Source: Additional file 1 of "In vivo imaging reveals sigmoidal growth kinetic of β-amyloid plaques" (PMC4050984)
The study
The authors use repeated two-photon imaging through a cranial window in living, anaesthetised Tg2576 mice, which express human amyloid precursor protein with the Swedish mutation, to measure how amyloid plaque number and size change with age.

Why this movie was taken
It is the long-term series, one imaged cortical volume in one mouse followed from 12 to 27.5 months of age. Methoxy-X04, injected before imaging, labels fibrillar amyloid (not soluble Aβ), shown in blue. The signal includes amyloid plaques and cerebral amyloid angiopathy (CAA, amyloid of blood vessels). Images are 3D volume renderings of stacks with 3 µm steps; only detected amyloid is shown, with autofluorescence background removed and contrast kept constant. Single panel; big grid squares 100 µm. Mouse age is printed below with a slider bar. Imaging was described as weekly, but the exact interval between movie frames is not stated. The file opens with a text card.

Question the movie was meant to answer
How do the number, size and position of individual amyloid deposits, and the vessel amyloid, behave over about 15 months in the same brain volume?

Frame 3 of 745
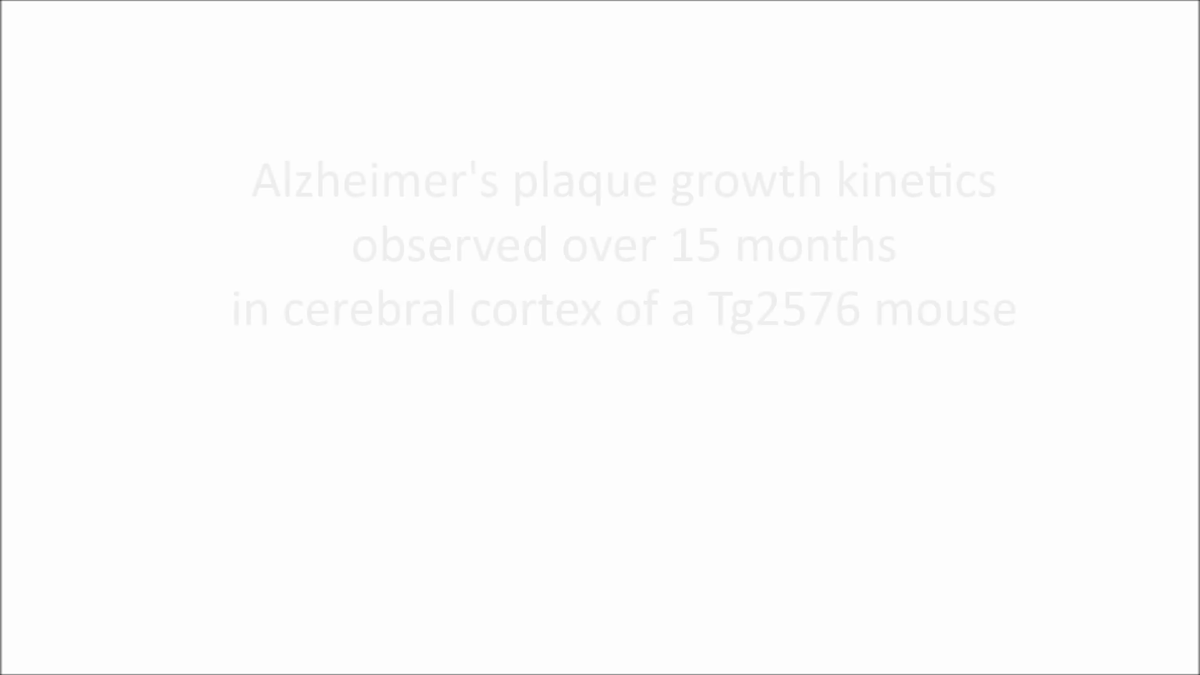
Neurons in the Tg2576 cortex make human amyloid precursor protein with the Swedish mutation, which makes it a better substrate for β-secretase, so β- and γ-secretase together release excess Aβ into the interstitial fluid. From other work, enzymes, microglia, transport across the vessel wall and drainage along arteries normally remove this peptide. When production outpaces removal, Aβ can nucleate into β-sheet fibrils. In the parenchyma these build plaques; in the walls of leptomeningeal and penetrating arteries, among the smooth muscle cells, they build CAA. Methoxy-X04 crosses the blood-brain barrier and binds the fibrils, so the movie will report deposited amyloid while soluble Aβ, neurons, glia and unaffected vessels stay unseen.

Following one volume from 12 to 27.5 months can separate processes that a single histological section mixes together: seeding of new deposits, growth of existing ones, and any shrinkage or loss. Plaque onset in this line is usually reported at around 9 to 12 months, so the series probably starts early in deposition.

The cortex itself is not yet in view. This frame holds only the fading-in title card, naming plaque growth over 15 months in a Tg2576 mouse, so the starting amyloid load cannot be judged yet.

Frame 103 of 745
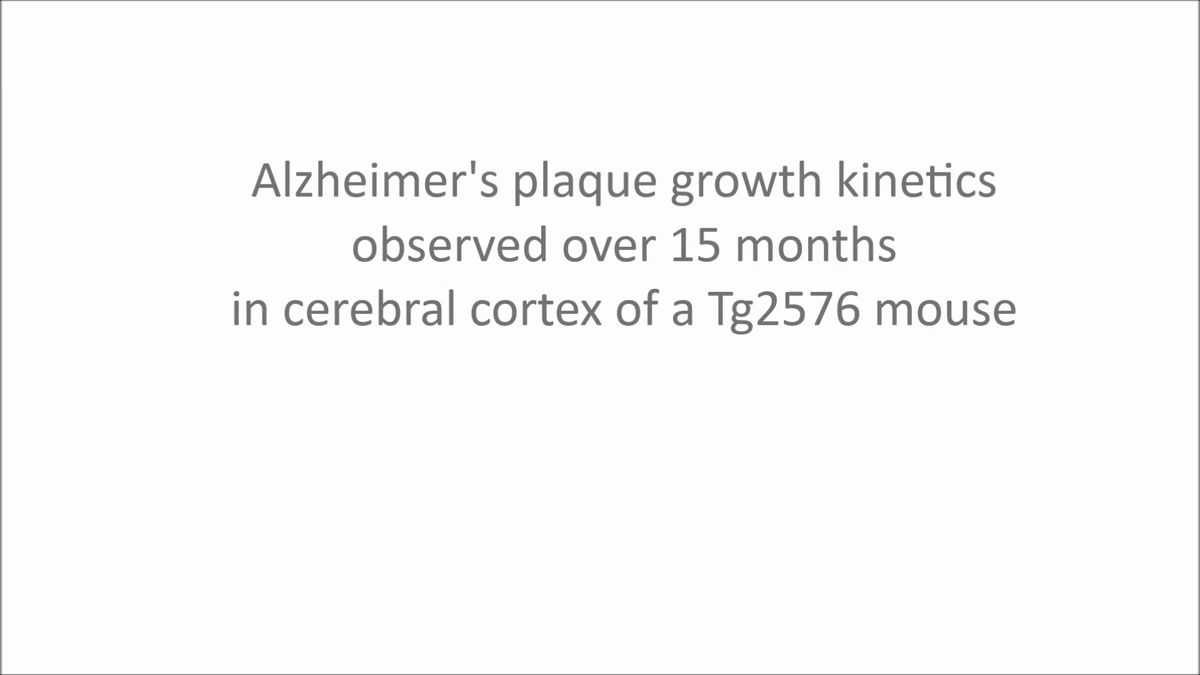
The cortex has still not been shown: the title card fills this whole stretch, so no plaque or vessel amyloid can be assessed and no mouse time has passed. The starting load at 12 months remains unknown.

When the volume appears, the cell biology suggests what to compare. If Aβ supply to existing fibrils limits deposition, known plaques should enlarge in place; if nucleation dominates, new deposits should appear in tissue that was empty before. Vessel amyloid would probably extend along arterial walls instead, because Aβ draining along the smooth muscle layer can add to fibrils already there. Microglia gather around plaques in other imaging studies and may compact or restrict them, so shrinkage or loss would also be informative, although a small deposit near the detection limit could seem to vanish simply through weaker labelling in one session.

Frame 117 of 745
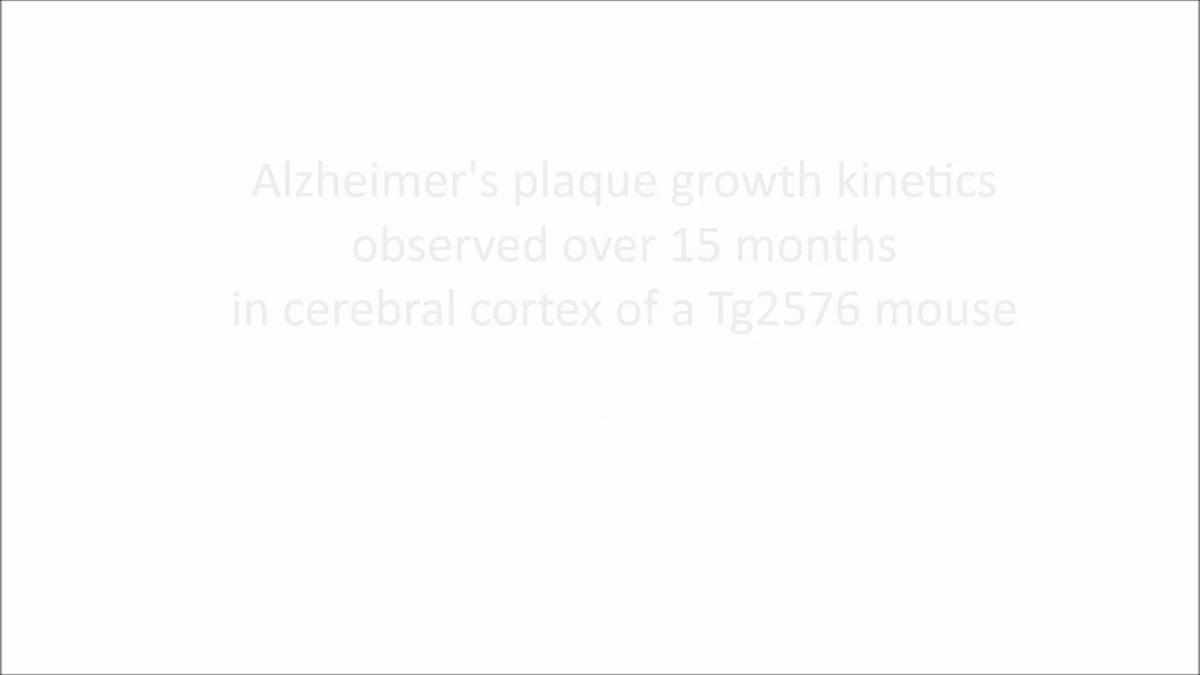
The cortex is still out of view, so the amyloid has no observable behaviour in this interval: the title card simply fades out, no mouse age has appeared, and the blank background is not amyloid-free tissue. The load at 12 months remains unknown.

When the first volume appears, it will be a baseline shaped by months of earlier Aβ release, since neurons in this line produce the peptide from early life, well before fibrils are usually detected. Any plaque present at 12 months would therefore have seeded before the series began, and its age could not be known, whereas a plaque first detected later could be dated to within its imaging interval, at least for when it crossed the detection limit. Comparing the two groups could show whether growth slows as a plaque ages, or as the whole brain does.

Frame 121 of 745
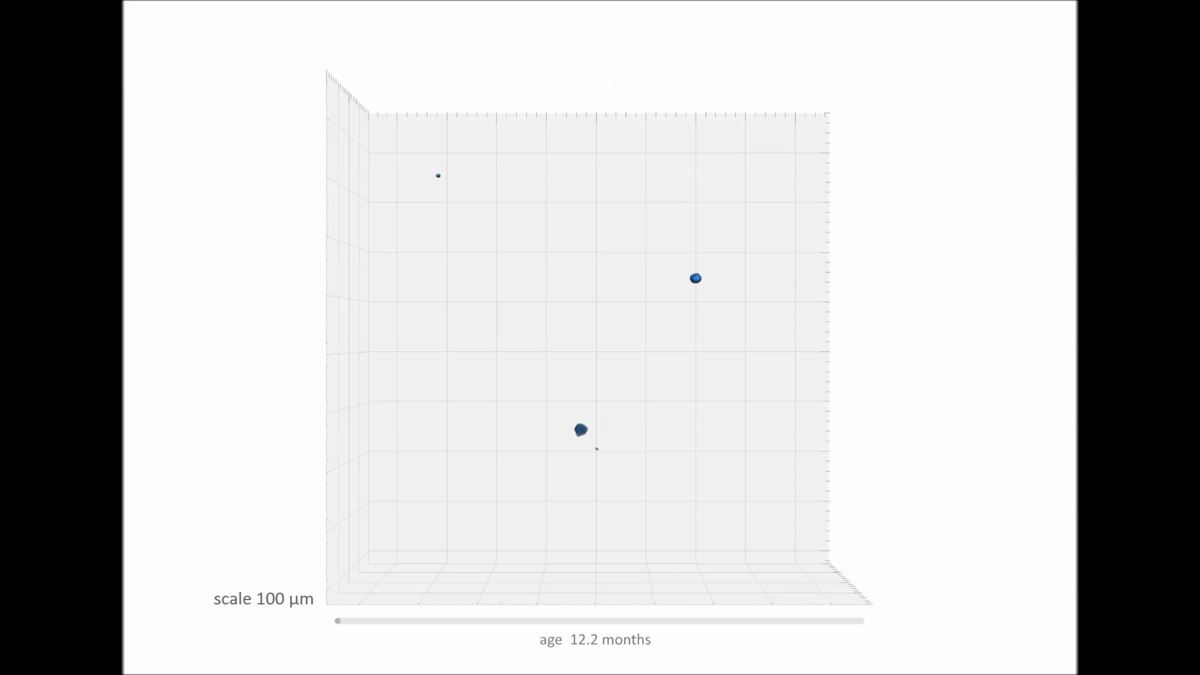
At 12.2 months this cortex is at an early stage of fibril deposition: Methoxy-X04 detects only four separate deposits in a field roughly 900 µm across, so nucleation has succeeded at just a few sites, although neurons have probably been releasing human Aβ throughout the tissue for most of the animal's life. That fits nucleation as the rare, limiting step, but the empty tissue may still hold soluble, diffuse or sub-threshold Aβ.

The two larger deposits are compact and rounded, about 25 µm across by the grid, as expected of dense-core plaques. Two much smaller ones could be recent seeds, slow growers or the edges of larger deposits; one lies about 50 µm from a large plaque in this view, though depth could separate them further. No deposit is elongated or tubular, so vessel amyloid is not evident yet. These four are the baseline for later growth, and all had formed before this session.

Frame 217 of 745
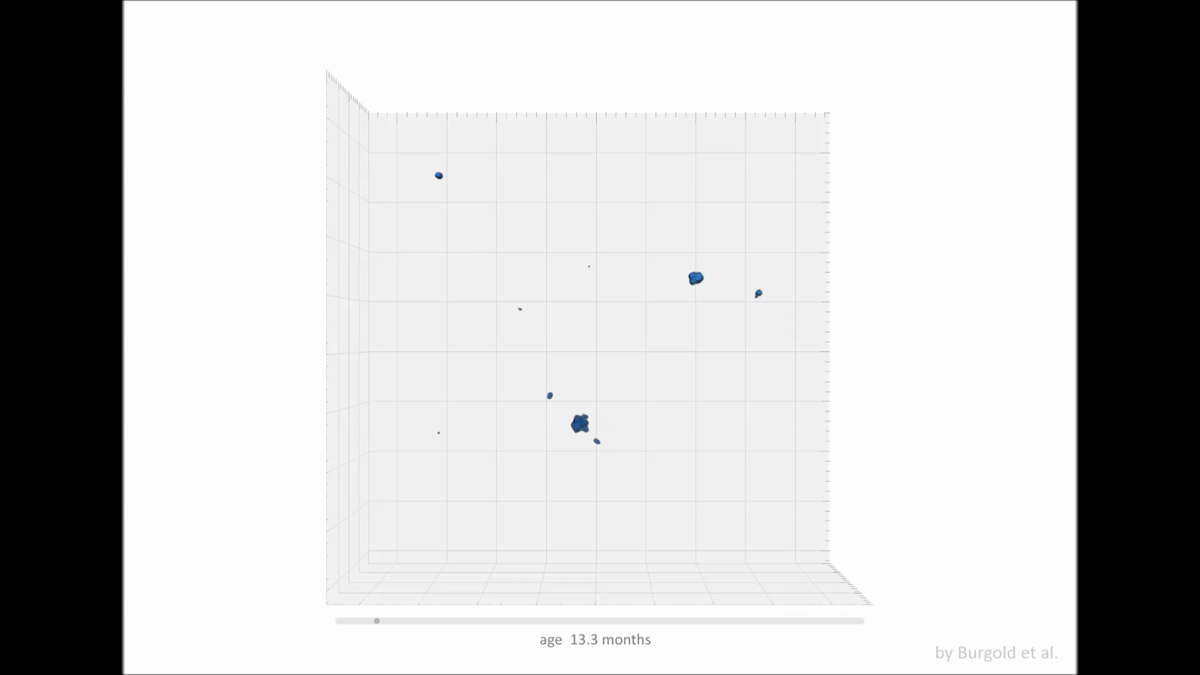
Over this month or so, nucleation and growth proceed together: all four baseline deposits enlarge in place while fibrils cross the detection limit at new sites, taking the count to nine by 13.3 months. The larger central plaque widens from about 25 to 35 µm and becomes lobed, probably because released Aβ adds unevenly to its surface, although absorption of tiny neighbouring deposits could look similar.

Two new deposits are convincing because they return larger at the same sites: one about 80 µm from the central plaque, first detected at 12.4 months, and one more than 100 µm from the other large plaque, first detected at 12.7. Their fixed positions fit insoluble fibrils. The faintest specks are less certain.

Detection is not steady, however. The central plaque's satellite is missing at 12.4 and 12.7 months. At 13.1 months the central plaque falls from about 34 to 15 µm, its satellite and one new deposit vanish and the other new one fades to a speck, yet all are back by the next session, so weaker labelling or detection is likelier than clearance and regrowth within a week. The upper baseline deposit barely changes in that session, so the loss is uneven across the volume. No deposit traces a vessel wall yet.

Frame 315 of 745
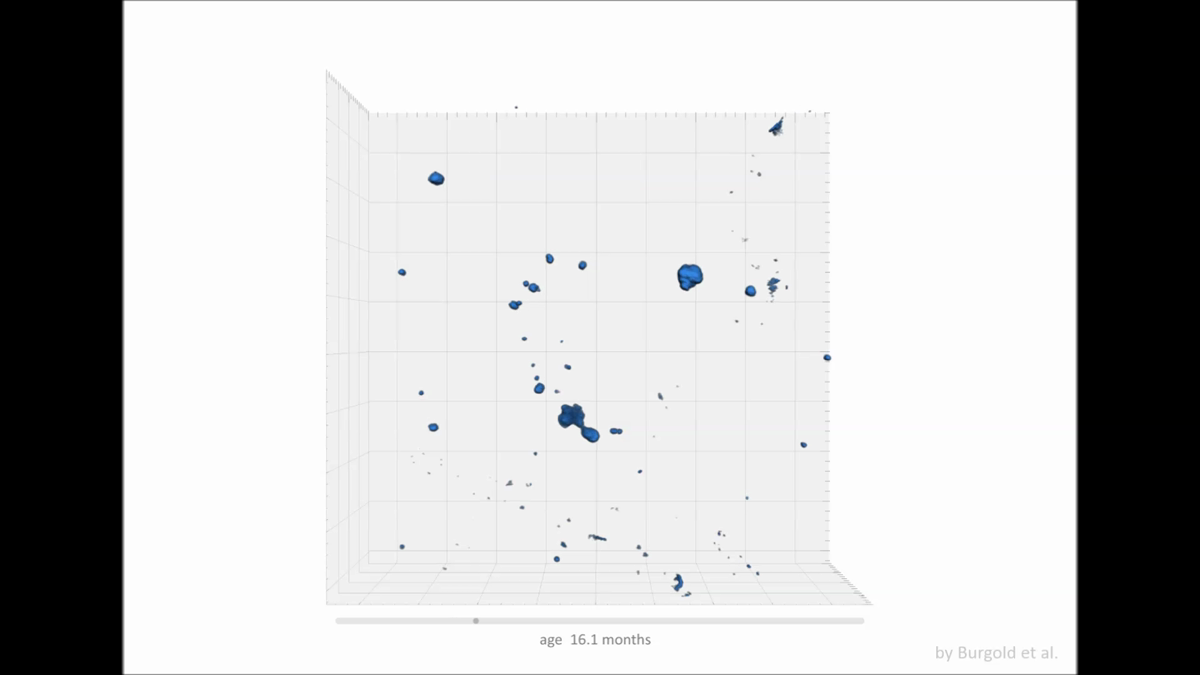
Deposition now shifts from a few plaques to many: over nearly three months, new sites keep crossing the detection limit while established plaques thicken in place. The isolated large plaque grows fairly steadily from about 30 to 50 µm, and small deposits between the two large plaques recur at the same places and enlarge, as expected if Aβ keeps adding to stable fibrils. The central plaque's satellite grows until the two touch in this view from 15.4 months, suggesting how separately seeded plaques can come to form one lobed mass; in APPPS1 mice about a quarter of initially separate close plaques merged this way (PMC3722456).

The abrupt increase between 15.2 and 15.7 months is probably not all new nucleation. The central plaque already thins at 14.7, is absent at both 15.0 and 15.2 months and returns larger in place at 15.4, while small neighbours shrink and rebound and the isolated plaque hardly changes. Those sessions were therefore under-detected, unevenly, and the later gain in sensitivity could reveal older small deposits.

The first vessel-like flecks appear in these same poor sessions, at one corner at 15.0 and near several edges at 15.2 months, then become conspicuous by 15.7. Deep tissue may therefore have been lost while the surface was still seen, though the movie does not report depth. Their angular shape and loose rows suggest early CAA, but no continuous vessel wall is outlined yet.

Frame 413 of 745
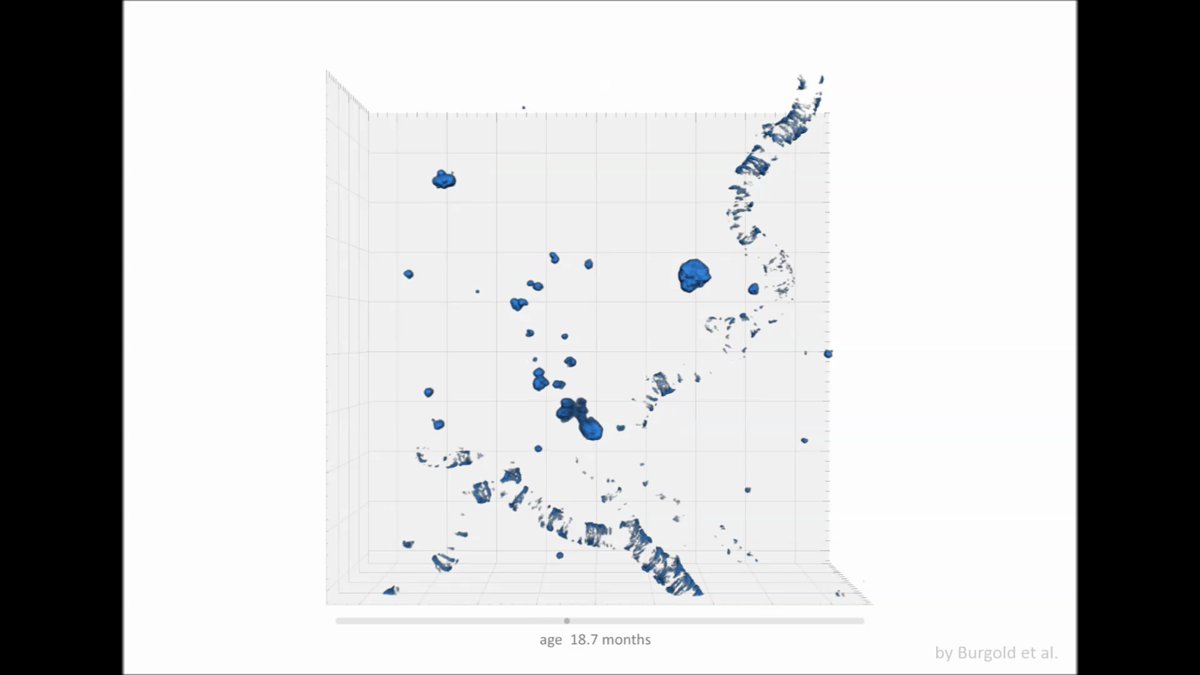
Vessel walls now become the main site of new deposition: between 16.1 and 18.7 months, scattered specks fill into banded tubes tracing two winding, branched vessels, so CAA is now clear. The bands run across the vessel axis, as expected if fibrils form between smooth muscle cells wrapped around an artery. The calibre, close to 60 µm in the widest segment, suggests leptomeningeal arteries. Deposits thicken first near the volume's edges, but isolated foci already lay farther along both paths, favouring multifocal seeding and infilling, probably fed by draining Aβ, over a single advancing front. Some small sites I earlier grouped with new parenchymal deposits were therefore probably vessel amyloid.

Plaques change more slowly: the isolated large one widens from about 50 to 65-70 µm, and small neighbours mostly persist and enlarge in place. The central plaque's former satellite grows faster than the lobed plaque it touches and is now a large body in its own right.

At 17.5 and again at 18.7 months vessel bands and plaques thin together. The first dip had more than reversed by 17.8, so weaker detection is likelier than simultaneous clearance at 18.7 as well. Then the lobes of the original central plaque become notched, but stay joined, while the satellite remains rounded.

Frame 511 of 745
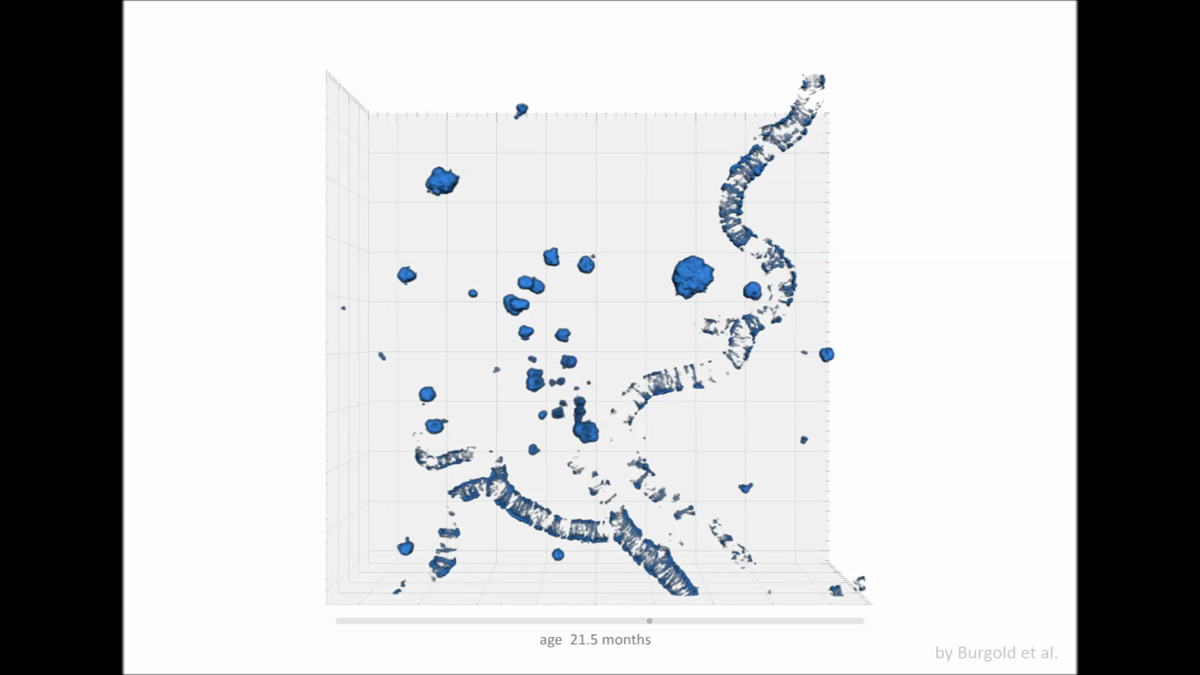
CAA now consolidates by infilling: between 18.7 and 21.5 months, fibrils fill many gaps between the bands, and the winding artery and the branched lower one become much more continuous sleeves, with the largest step at 20.8 months. The lower trunk's calibre stays at 55-60 µm, so the coat is probably spreading around and along the smooth muscle layer rather than visibly widening the vessel. A third, fainter vessel also fills in, but remains patchy and so lags behind.

In the parenchyma, growth of existing plaques outweighs new seeding. The isolated large plaque widens from about 65 to 80 µm, and many small neighbours become clearly larger in place, while only a few new specks appear. Fixed positions suggest Aβ adding to stable fibrils.

At 20.3 months plaques and vessel bands thin together and then rebound, so sensitivity probably dipped. The central mass shows where such dips bite: the original lobes break apart at 19.1 and 20.3 months, rejoin by 19.6 and 20.5, and fragment again at 21.5, while the former satellite beside them stays whole. At 21.5 vessel sleeves also thin, by about a fifth in the lower vessel, although most plaques hold their size. Partial signal loss that affects thin walls and perhaps deeper amyloid is therefore likelier than local clearance, which is not excluded.

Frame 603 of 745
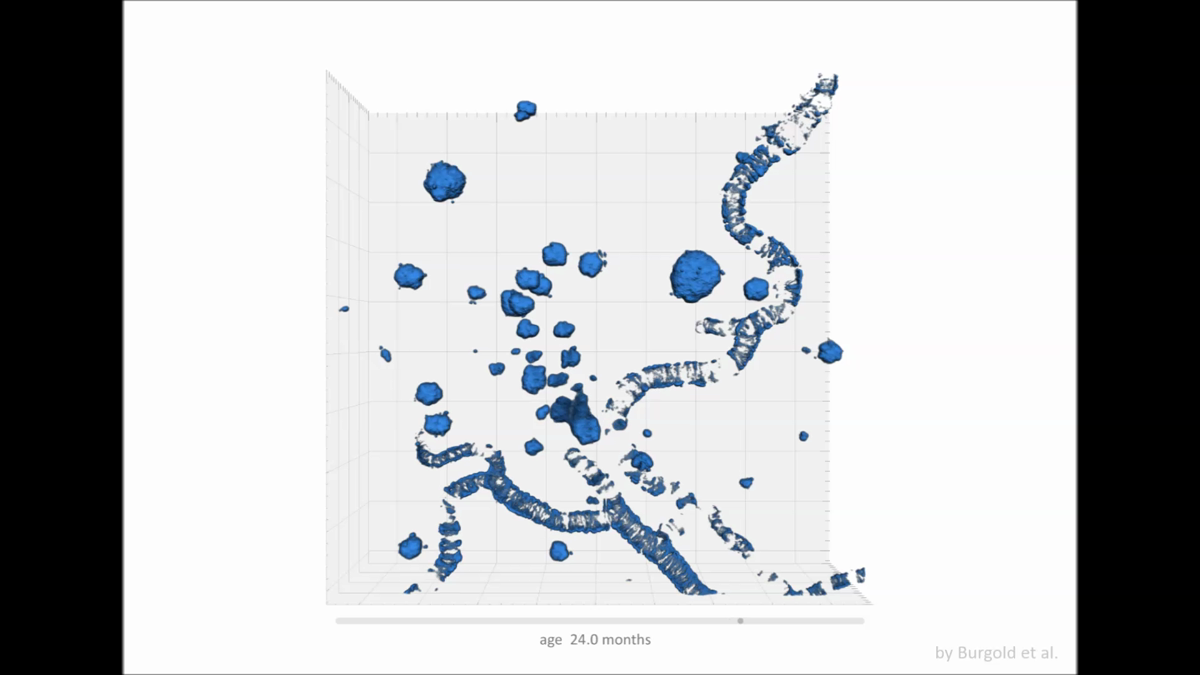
Plaques keep growing in place while vessel amyloid thickens more unevenly. From 21.5 to 24.0 months the isolated large plaque widens from about 80 to 100 µm, and most mid-sized ones gain a similar 15-20 µm. Similar gains across sizes would fit Aβ adding at plaque surfaces, although a session-wide rise in sensitivity would add a similar rim. A few small deposits barely enlarge, so local supply or microglial restriction probably differs between sites.

The central mass has rejoined by 21.7 months, but its lobes stay deeply notched, thin again at 22.6, and form one solid outline only from 22.8. Such quick and repeated recovery favours lost detection over clearance.

Seeding continues at a low rate: one small rounded deposit appears near the winding artery's inner end at 21.7 months, persists and enlarges. A second one beside it, prominent from 22.8, lies where a small deposit had been visible from 15.4 months, so it is probably a returning plaque and not a new one.

The lower branched vessel's sleeve is largely filled by 22.8 and then gains only slowly, perhaps because little uncoated wall remains. The third vessel stays patchy while bands appear at its outer end, and the winding artery's outer end stays sparser than before, possibly an edge-of-volume loss.

